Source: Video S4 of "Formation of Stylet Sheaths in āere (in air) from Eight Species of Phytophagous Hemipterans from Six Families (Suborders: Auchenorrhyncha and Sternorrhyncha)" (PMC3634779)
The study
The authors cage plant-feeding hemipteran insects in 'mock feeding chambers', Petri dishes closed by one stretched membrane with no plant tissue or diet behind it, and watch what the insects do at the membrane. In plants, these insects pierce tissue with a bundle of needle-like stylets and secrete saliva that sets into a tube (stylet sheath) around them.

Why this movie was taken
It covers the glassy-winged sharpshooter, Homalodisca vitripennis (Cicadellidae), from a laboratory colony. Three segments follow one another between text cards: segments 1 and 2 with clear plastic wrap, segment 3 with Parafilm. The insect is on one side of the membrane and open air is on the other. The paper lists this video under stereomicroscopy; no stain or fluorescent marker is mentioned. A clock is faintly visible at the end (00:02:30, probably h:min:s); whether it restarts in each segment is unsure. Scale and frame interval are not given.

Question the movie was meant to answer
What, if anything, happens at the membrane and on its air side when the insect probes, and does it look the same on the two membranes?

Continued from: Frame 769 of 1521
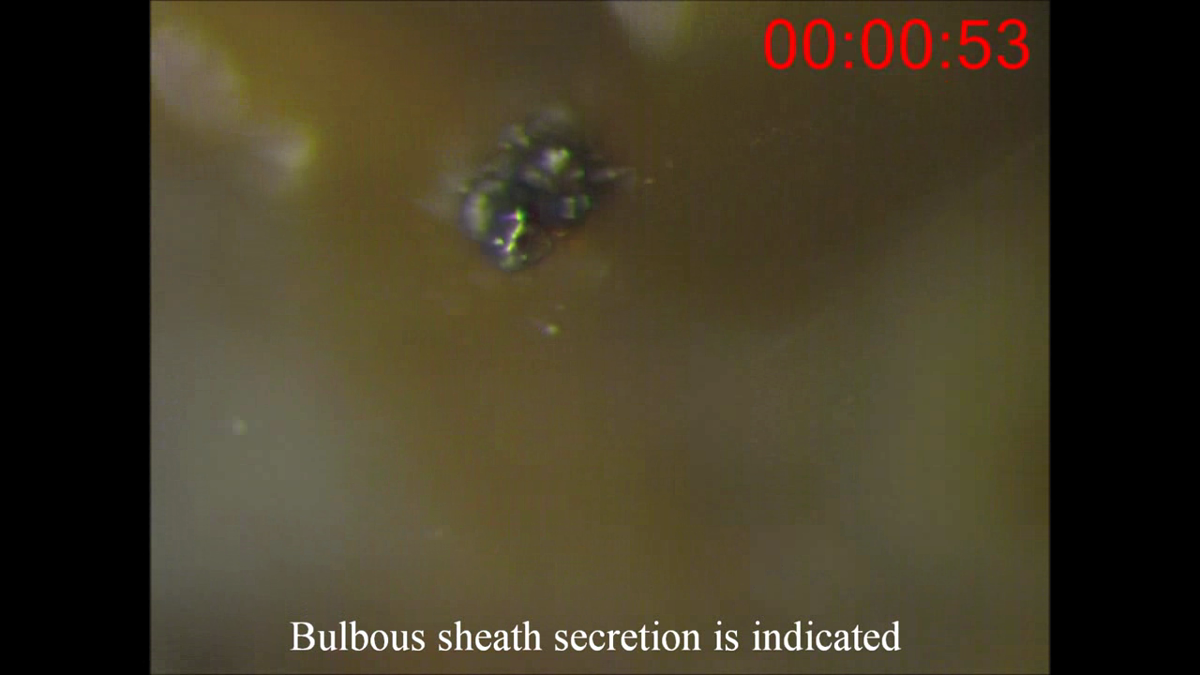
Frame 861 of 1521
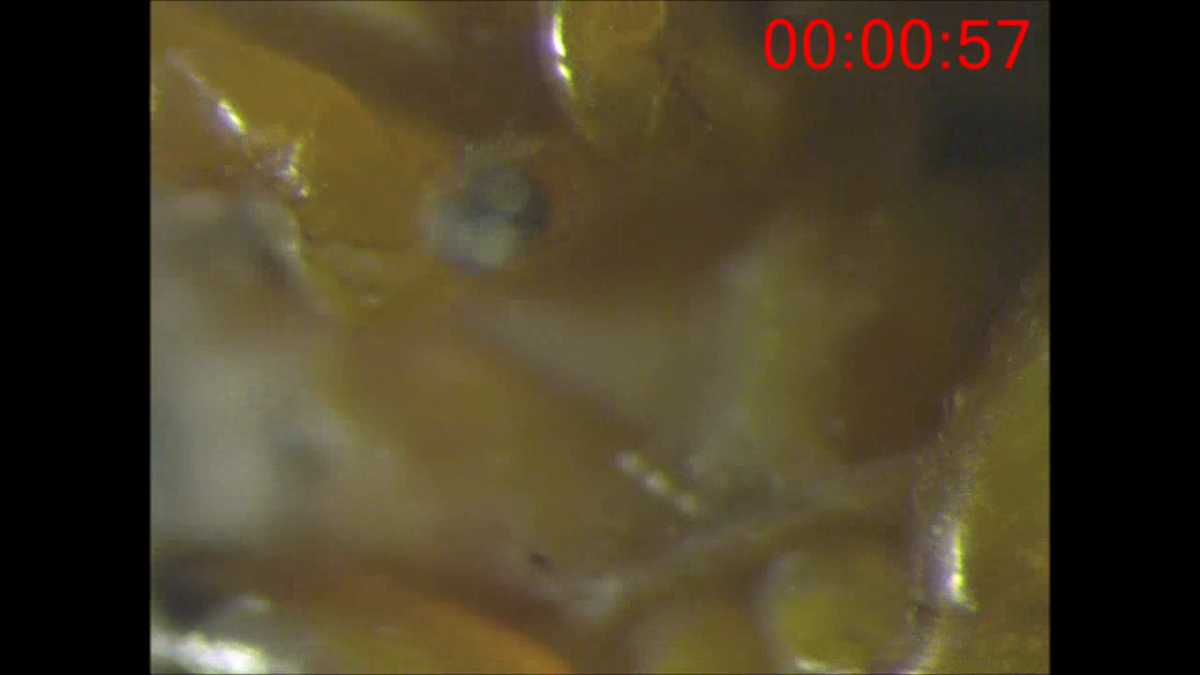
The sharpshooter stays settled at this site until about 57 s, then its body begins to slide. Through 55 s the glossy saliva and the specks are sharp while the body is blurred. As the focus then moves deeper, the leg and body cuticle sharpens, with edges and fine surface texture emerging, while the saliva softens into rounded highlights over the dark tip. This supports my earlier reading that the saliva lies at or near the plastic, nearer the viewer than the underside of the body. It does not by itself show which side of the membrane the saliva is on.

To nearly 57 s the legs, plates and dark tip hold still together. In the last fraction of a second the legs and ventral plates start to slide to one side, and the bright lower highlight, which is probably saliva, lags well behind them. Focus is changing at the same moment, so part of this could be parallax, but it may be the start of the insect's departure.

The bulb is lost in the blur, and nothing here shows new secretion, collapse or a hollow sheath.

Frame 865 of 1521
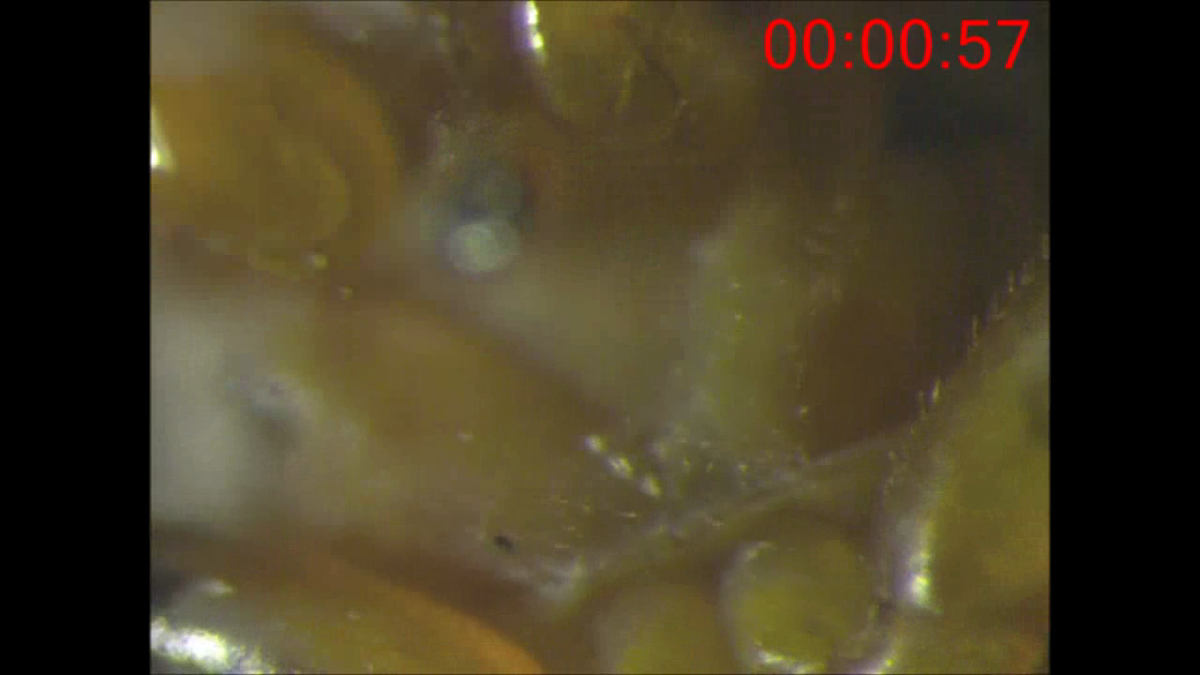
The sharpshooter's body keeps sliding while its saliva stays nearly in place, so the two can move separately. In a fraction of a second, the legs and ventral plates travel farther in the direction in which they had begun to move, while the brighter lower lobe shifts much less. The plate or leg segment beside it changes outline and its glints are rearranged, which suggests that part turned. Focus is still deepening, so some of the difference could be parallax.

The bright lobe is probably saliva held by the membrane, or by the stylets still passing through it. The dimmer, darker lobe shifts with respect to it, partway with the body, as expected if it is the labium tip beginning to be carried off the site with the flexible labium taking up the slack.

The bright lobe stays compact without visibly stretching or smearing. Withdrawal is not yet resolved and no fresh secretion is seen, but the insect seems to be leaving the probe.

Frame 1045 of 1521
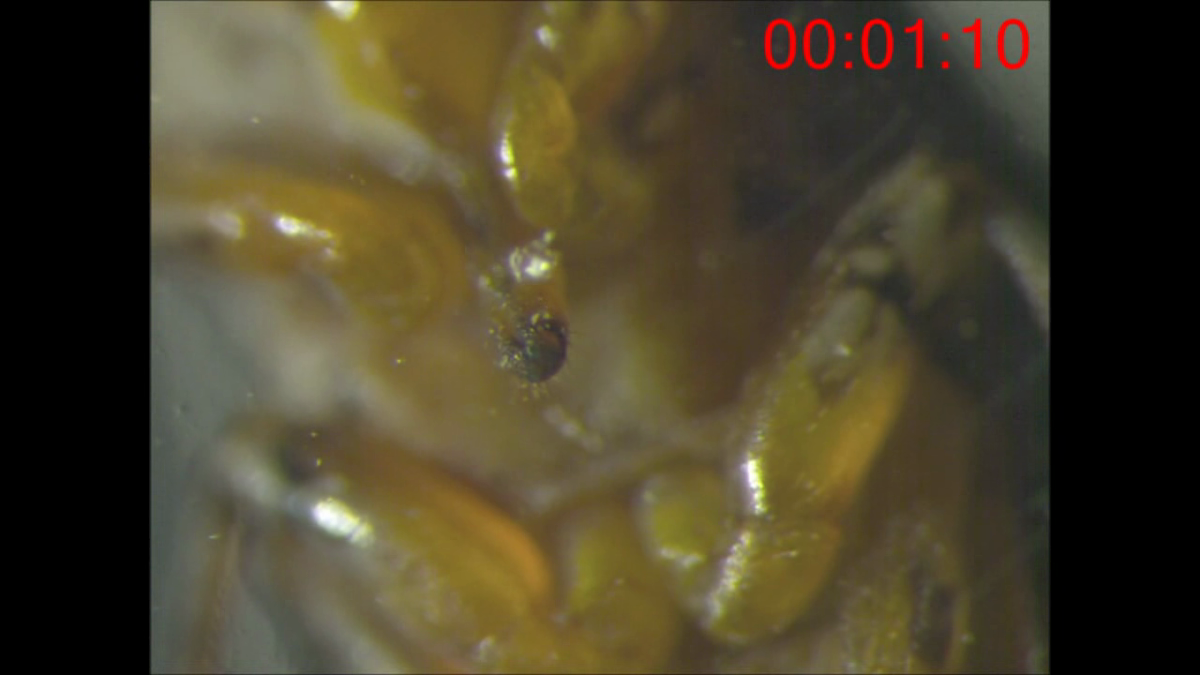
The sharpshooter pulls its labium off the probe site at about 57 s, and the saliva it leaves stays fixed to the plastic. In roughly half a second, while the legs and ventral plates slide across behind the membrane, a dark, rounded tip emerges from behind the bright saliva and comes to rest beside it, about one tip-width away. At 58 s it is in focus: a cleft, bristly labium tip, its bristles probably touch and taste sensilla like those on other leafhoppers' labia. It is about as large as the dark two-lobed body that had occupied the site, and no dark body remains there, so that body was mostly labium tip seen through clear saliva.

Between 59 and 61 s the tip moves farther off, while the deposit keeps nearly the same place relative to specks on the plastic. Refocused at 59 s, the deposit is small and glassy: a bright knob with a lacy, partly ring-like border and a short side projection. The knob could be the sheath seen end-on, and the border a flange of saliva that had set around the labium's contact.

After a cut of several seconds, the labium can be traced as a rod passing behind the deposit to its bristly tip, which twitches slightly at 1:10. The stylets remain unresolved, so their withdrawal is inferred, and a hollow sheath is still unshown.

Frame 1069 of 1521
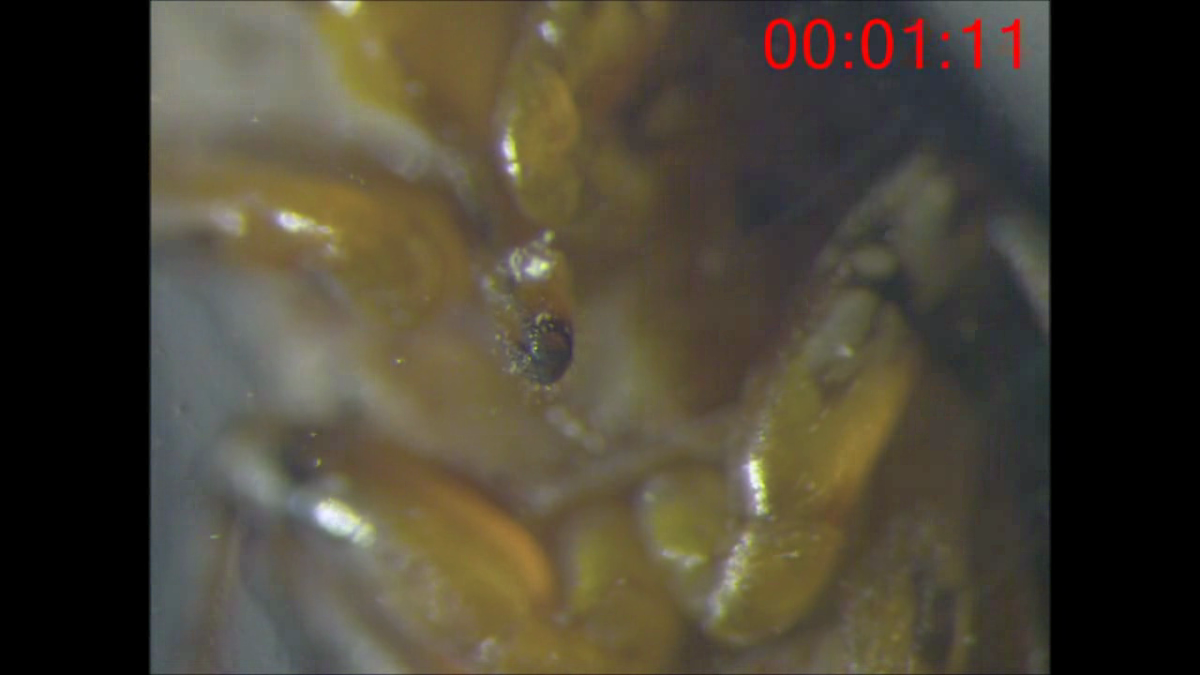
The sharpshooter makes small movements of its labium while most of its body stays put. Between 1:10 and 1:11 the dark, bristly tip shifts slightly sideways, and its bristle fringe becomes harder to see along the edge farthest from the glassy deposit, as if the tip had tilted. The farther legs and body plates keep their positions, so a whole-body shift or stage drift is unlikely. A part of the insect just headward of the deposit moves a little near the end, so a slight movement of the head or a foreleg base may accompany the labium's own muscles. It may be feeling the surface with its sensilla or settling after the probe, but the shift is too small to tell these apart.

The deposit keeps its place and main glints, and no strand visibly connects it to the tip. This again fits set saliva anchored to the plastic. I see no fresh saliva, no stylets and no renewed probing. The slight paling over the insect at the end is probably the start of a fade, not a change in its cuticle.

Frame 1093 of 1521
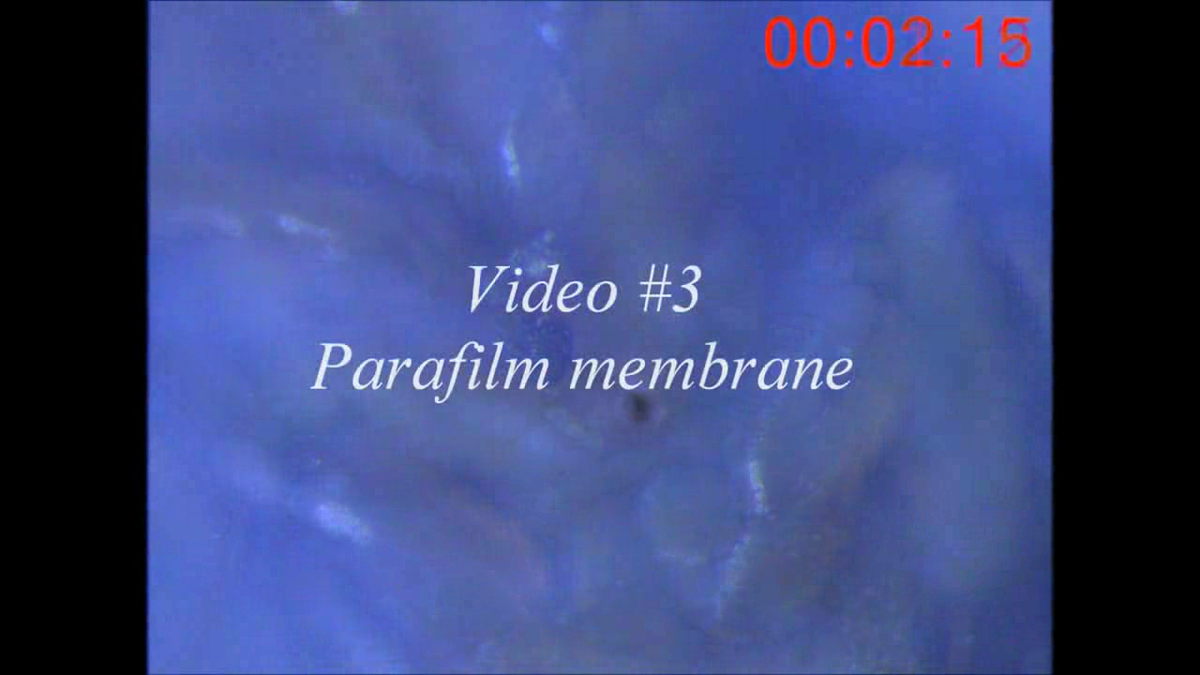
The sharpshooter gives no sign of re-probing before its segment ends. Its bristly labium tip, legs and the glassy mass keep their positions until they fade at 1:12, so the deposit still looks like set saliva fixed to the plastic, with its secretion and any hollow interior unshown.

A small dark spot emerges away from the mass as the sharpshooter fades and grows clearer while everything else weakens. It therefore probably belongs to the incoming Parafilm segment rather than being new saliva or stylets on the plastic wrap. It could be a mouthpart tip or a probe site, but it is too faint to identify.

Parafilm is the real surface test: a similar anchored, shape-holding deposit would suggest that setting depends mainly on the saliva, not on plastic wrap. The incoming clock reads 2:15, so it seems not to restart between segments and probably does not count from the start of each probe.

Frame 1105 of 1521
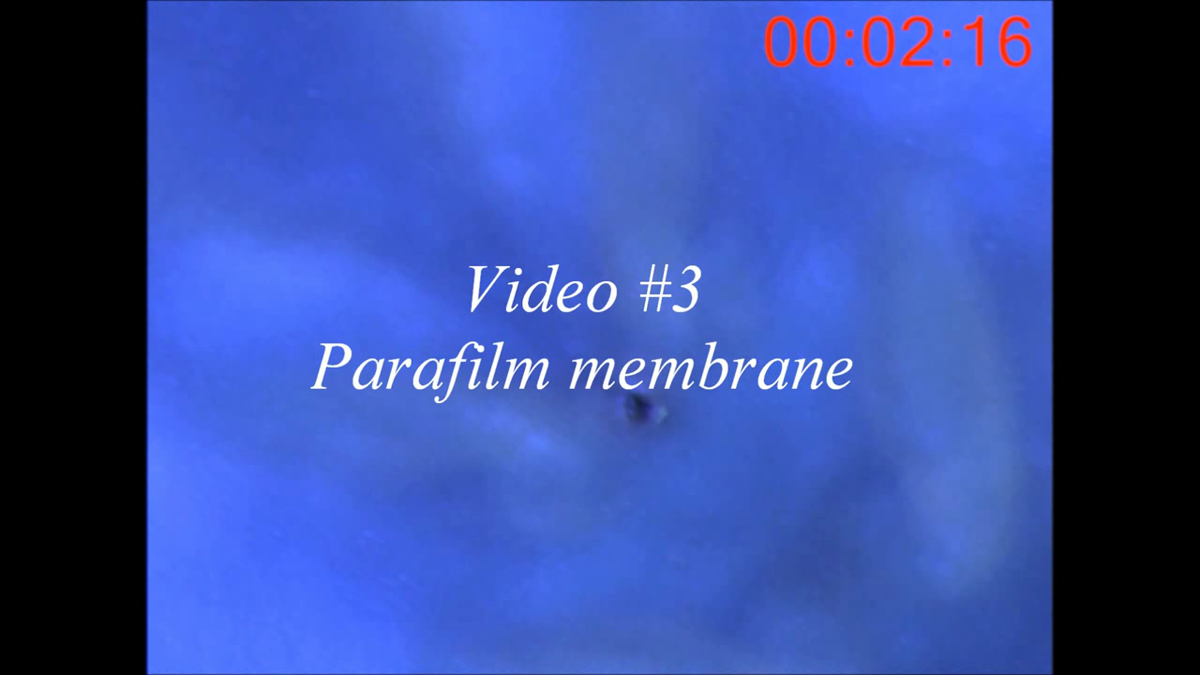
The sharpshooter appears to be held close behind the Parafilm, perhaps already probing. As the last of the plastic-wrap animal fades, the small dark spot stays and sharpens, confirming that it belongs to this segment. It now has a few tiny glints along one side. The broad, soft shapes around it, some elongated, are probably the insect's legs and body.

Parafilm is waxy and scatters light, so structures some way behind it blur, while something touching it or on its air side can stay crisp. The spot is therefore probably at the membrane: perhaps the dark labium tip pressed against it, with the glints being saliva where the stylets emerge. A puncture or a stray particle could look similar.

Neither spot nor body visibly moves; the growing clarity is only the fade. No stylet, growing deposit or sheath can be made out yet, so the comparison between membranes remains open.

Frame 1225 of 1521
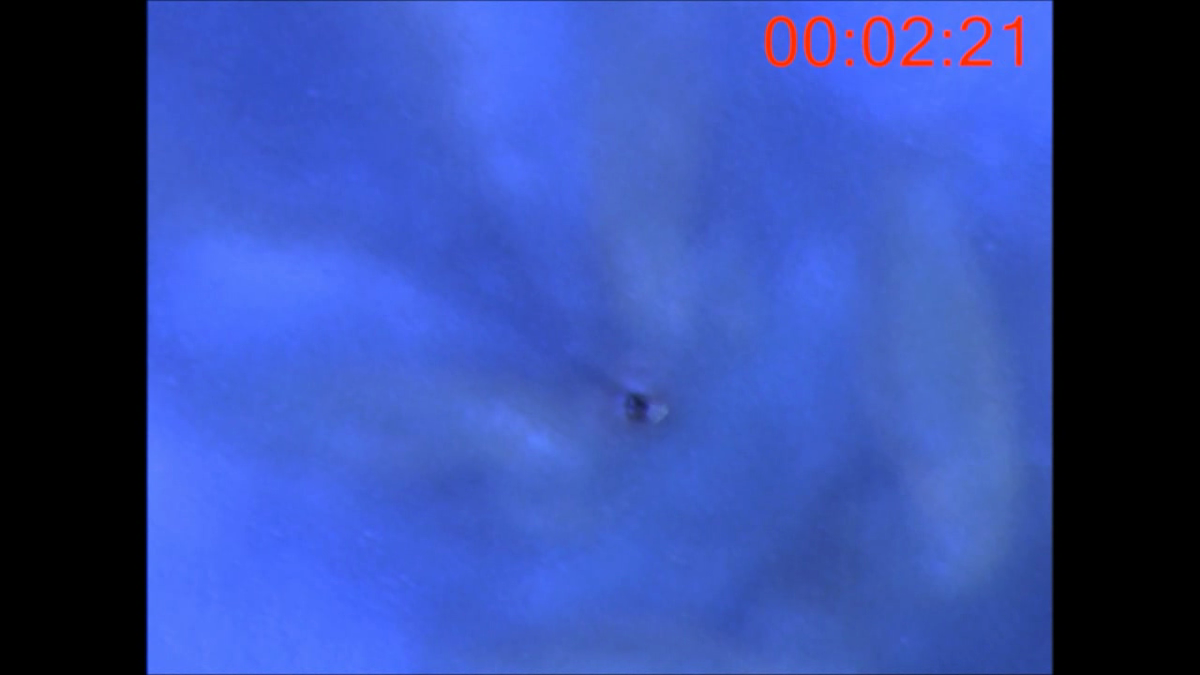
The sharpshooter seems to be holding its labium at one site on the Parafilm. With the title gone, a dark, narrow streak can be seen running from the blurred body to the small dark spot, becoming more distinct as it nears it. That is what a labium sloping down to the membrane would look like through a light-scattering film, so the spot is more likely the labium tip, or the stylets' entry point beneath it, than a stray particle. A shadow or a fold in the stretched film remains possible.

A small, pale, glassy lump projects past one edge of the spot and keeps its place and size from 2:17 to about 2:21, without spreading. It could be saliva already set where the stylets emerge, as on plastic wrap, but too little of it shows here to reveal lobes or a tube. Only at the very end does it begin to look broader on the side facing the dark tip. Until then the tip and legs stay still, which suits a settled probe, though no stylet movement or secretion is visible. The deposit's origin has again been missed.

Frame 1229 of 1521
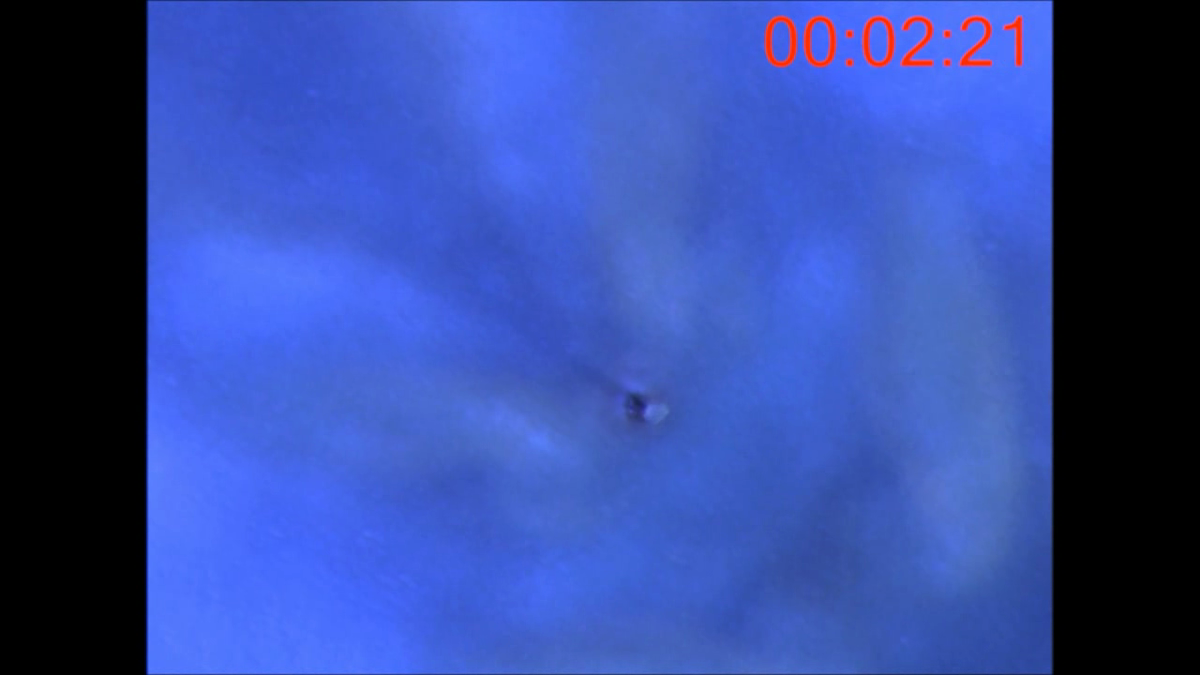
The sharpshooter is probably beginning to slide its labium tip away from the probe site on the Parafilm. Within a fraction of a second, the visible part of the pale lump grows by nearly half, while the dark spot beside it shrinks. The growth is almost all on the side facing the dark tip; the lump's outer end hardly moves. That is what uncovering would look like, with more of an already formed deposit showing as the dark tip behind it shifts. Fresh saliva pushed out beside the stylets is possible, but it would not by itself explain why the dark spot gets smaller.

The streak leading to the spot and the blurred legs and body still hold position, so this seems to be a movement of the labium rather than a change of stance. The lump stays attached and does not run along the wax, which fits saliva that has at least partly set. No stylets are resolved.

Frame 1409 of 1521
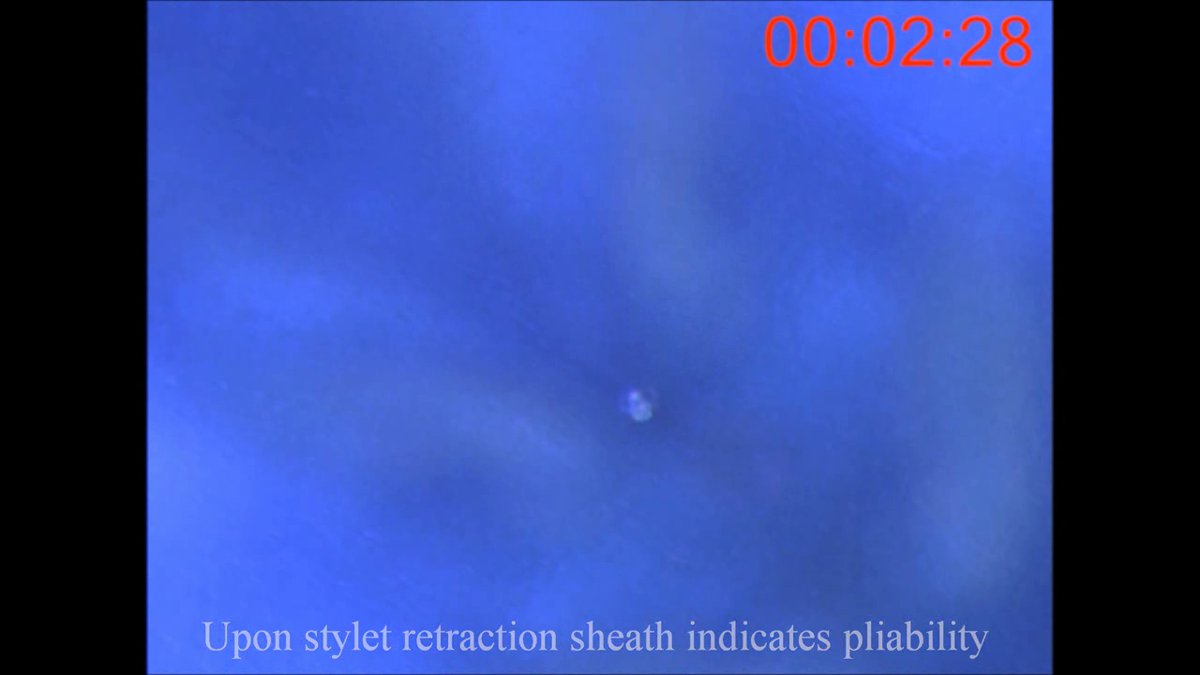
The sharpshooter pulls its labium away from the Parafilm, and the saliva it leaves bends: a short, beaded sheath swings and then settles, fixed at its base. Between 2:21 and 2:22 the outer end of the pale lump is drawn farther out, in the direction in which a faint smudge, probably the labium tip, slides away behind the film. The dark tip then clears the site and a longer, beaded body is exposed, joined to the membrane at one end. Over about the next second its free end swings back toward the base, and its visible length roughly halves while the base stays put.

This supports the authors' caption of "pliability". The retracting stylets probably dragged the sheath over, and it recoiled once they were free, perhaps tilting up toward the viewer or curling. Its beads stay recognisable and its area changes little during the main part of the swing, so bending fits better than fluid shrinking back, although surface tension could help in a soft gel. A free end that moves while the base is held also suits a body projecting into air. The stylets themselves are not resolved.

From about 2:24 to 2:28 the deposit holds its new shape and place while a nearby blurred limb shifts, so it is anchored to the film rather than the insect. An anchored deposit is also what remained on plastic wrap, suggesting that setting does not depend on one surface.

